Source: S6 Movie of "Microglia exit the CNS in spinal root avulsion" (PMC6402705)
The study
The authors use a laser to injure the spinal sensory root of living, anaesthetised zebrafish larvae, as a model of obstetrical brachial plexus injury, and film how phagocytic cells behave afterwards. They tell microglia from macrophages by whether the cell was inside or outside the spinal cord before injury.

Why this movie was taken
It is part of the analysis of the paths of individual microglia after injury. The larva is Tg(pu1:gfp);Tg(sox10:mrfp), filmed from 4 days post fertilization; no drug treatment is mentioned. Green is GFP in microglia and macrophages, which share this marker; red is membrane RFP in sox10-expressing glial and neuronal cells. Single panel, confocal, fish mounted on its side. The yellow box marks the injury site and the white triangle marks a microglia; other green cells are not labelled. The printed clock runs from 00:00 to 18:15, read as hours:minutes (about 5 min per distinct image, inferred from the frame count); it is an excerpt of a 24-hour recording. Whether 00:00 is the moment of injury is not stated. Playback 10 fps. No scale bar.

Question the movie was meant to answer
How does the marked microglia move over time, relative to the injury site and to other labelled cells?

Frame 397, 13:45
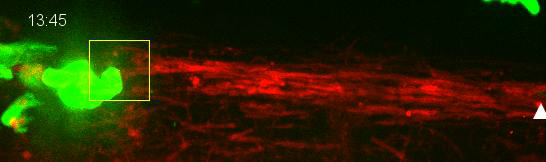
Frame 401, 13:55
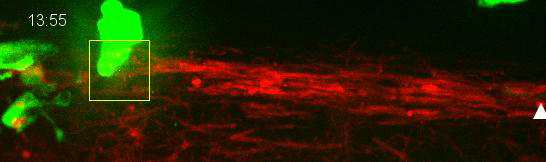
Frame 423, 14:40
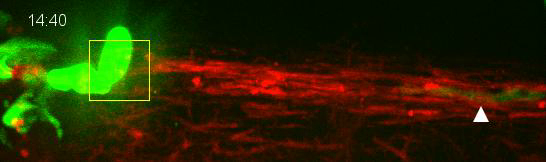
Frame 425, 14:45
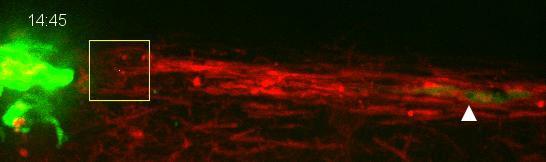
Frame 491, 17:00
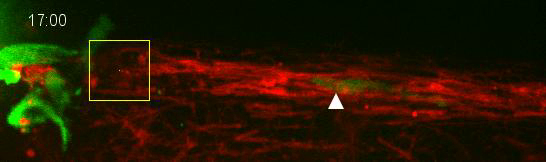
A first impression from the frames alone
A sox10-positive mass sharpens into a branched, cell-like shape while the bundle dims. Small sox10 spots enter from the field edge after about 08:40 as the tissue drifts. From 13:45 they form a mass that becomes larger, brighter and more angular by 17:00-18:15, with a downward process reaching toward the arched phagocyte. The sox10 signal in the bundle falls over the same period, so bleaching alone predicts the opposite. It could be a glial cell or neuronal ending growing or spreading among phagocytes, a repair response, or swollen damaged membrane. The notes treat it only as a stationary mass overlapped by phagocytes.

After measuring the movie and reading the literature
A branching glia-like cell builds up beside the wound
In one young zebrafish, a red-labelled, many-armed structure beside a laser-cut sensory root, which may be a support cell, became larger and brighter over about three hours while surrounding labelled tissue faded, and a second movie that seems to show the same fish has it extending and withdrawing arms.

This is one structure in one animal. Its identity, 3D volume and dependence on injury could not be tested: there is one membrane marker, only projections, and no uninjured root.

At the left edge of the movie, between a static green sheet and an arched green phagocyte, a red (sox10) mass builds up. Tissue slides right throughout, and spots do enter from the edge before about frame 397. From frame 411 the mass keeps about the same drift-corrected width but thickens downwards. Its area rises from 348 to 638 px and mean red from 134 to 155, while a nearby dot, the phagocyte's inclusion, bundle and ventral meshwork fade. Across the rest of the field 0 of 71 tiles rose more than 1.5-fold and the median was 0.85. A downward process appears near frame 443.

Some results limit this. The gain levels off by about frame 490, and area has no steady trend over all low-cover frames. Phagocytes passing over the mass hide red. Rigid tiles on the mass itself are mixed, 2 of 5 up. Nothing becomes sharper, so the first reader's 'sharpens' should be 'grows and branches'.

S3 seems to show the same animal by the arrangement of five landmarks, although frame matching did not settle its timing. There the mass is a compact spiky body. Its upper-left arm area rises, collapses and recovers (56, 197, 26, 82, 95 px) while the control dot only declines (images). Red signal holds as the bundle fades, with a partly clipped core. S3 shows turnover of arms, not continued growth. A faint granular body with bright dots lies below it, like the injured ganglion in S2 Fig, which suggests a position at the root.

The best reading is a living sox10+ structure, likeliest glia, spreading among phagocytes (about 55%). A pre-existing cell entering the z-stack or being uncovered remains possible; so, within the living reading, do an axon ending or pigment-lineage cell. Cause and any repair role are untested. S2, S4, S8 and S10 showed no equivalent in viewed frames: 0 of 5 movies is an independent repeat.

The passages and figures of the source paper I read do not mention it; S16, on the same analysis, shows green only. The nearest opened work describes sox10-labelled DRG ensheathing cells that extend processes and respond to injury (PMC6098834), with related entry-zone glia and axon regrowth. This is at most a new single-animal case of a known kind.

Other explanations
1. Edge entry and uncovering of a pre-existing cell. For: explains much before frame 397, and GFP cover measurably hides red. Against as sole cause: constant corrected width, similar cover, new downward process. 12%.
2. Axial drift bringing a pre-existing branched cell into the stack. For: projections cannot exclude it. Against: no sharpness change in bundle, arched cell, GFP sheet or ventral meshwork, and no comparable rise elsewhere (0 of 71 tiles). 18%.
3. Inert swollen membrane or material inside a phagocyte. For: early overlap with GFP. Against: mean G in mass falls 174 -> about 95, and arms turn over in S3. 8%.
4. Ending of a regrowing DRG axon, one form of a living sox10+ structure. For: DRG axons regrow to the entry zone after this injury and retract (PMC6996490). Against: a compact broad body that persists for hours; no scale bar to decide. About 10%, within the 55%.
5. Pigment-lineage cell, also living and sox10+: possible from established knowledge, untested. About 5-10%, within the 55%.
Remaining about 7%: none of these.

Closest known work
Nearest, opened at passages: PMC6098834, same laboratory. Sox10-labelled ensheathing cells of zebrafish DRG extend processes around neurons, remodel after cell ablation and respond to axon damage. Same: dynamic sox10+ glia at an injured DRG. Differs: earlier stage, sox10:eos, soma ensheathment, no phagocyte cluster and no root avulsion in the passages read.
PMC9207214 (opened at passages): sox10:mrfp oligodendrocyte-lineage cells at the entry zone; sox10+ cells respond to ablation of non-sensory (n=13) but not sensory-related (n=19) oligodendrocytes. Differs: not an avulsion with phagocytes.
PMC6996490 (opened at passages): DRG axon regrowth and retraction after this injury; axons, not a persistent branched body.
PMC8834209 (not opened; abstract opening): OPC recruitment in adult zebrafish brain wounds.
PMC6402705 (source, opened at passages): mass visible but not described.
Left as new: only this one late, persistent branched sox10+ body beside phagocytes after root injury.

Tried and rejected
Bundle alone as drift reference (nearby dot used). Gradient sharpness as a sign of focus: unchanged. Placing S3 on the S6 clock by frame matching: no consistent sequence of matches. First S3 segmentation contaminated by the yellow box, redone. Rigid tile templates for the mass itself: mixed, 2 of 5 up, unsuited to a shape that changes, kept as evidence against. A steady increase to the end: rejected, it plateaus.

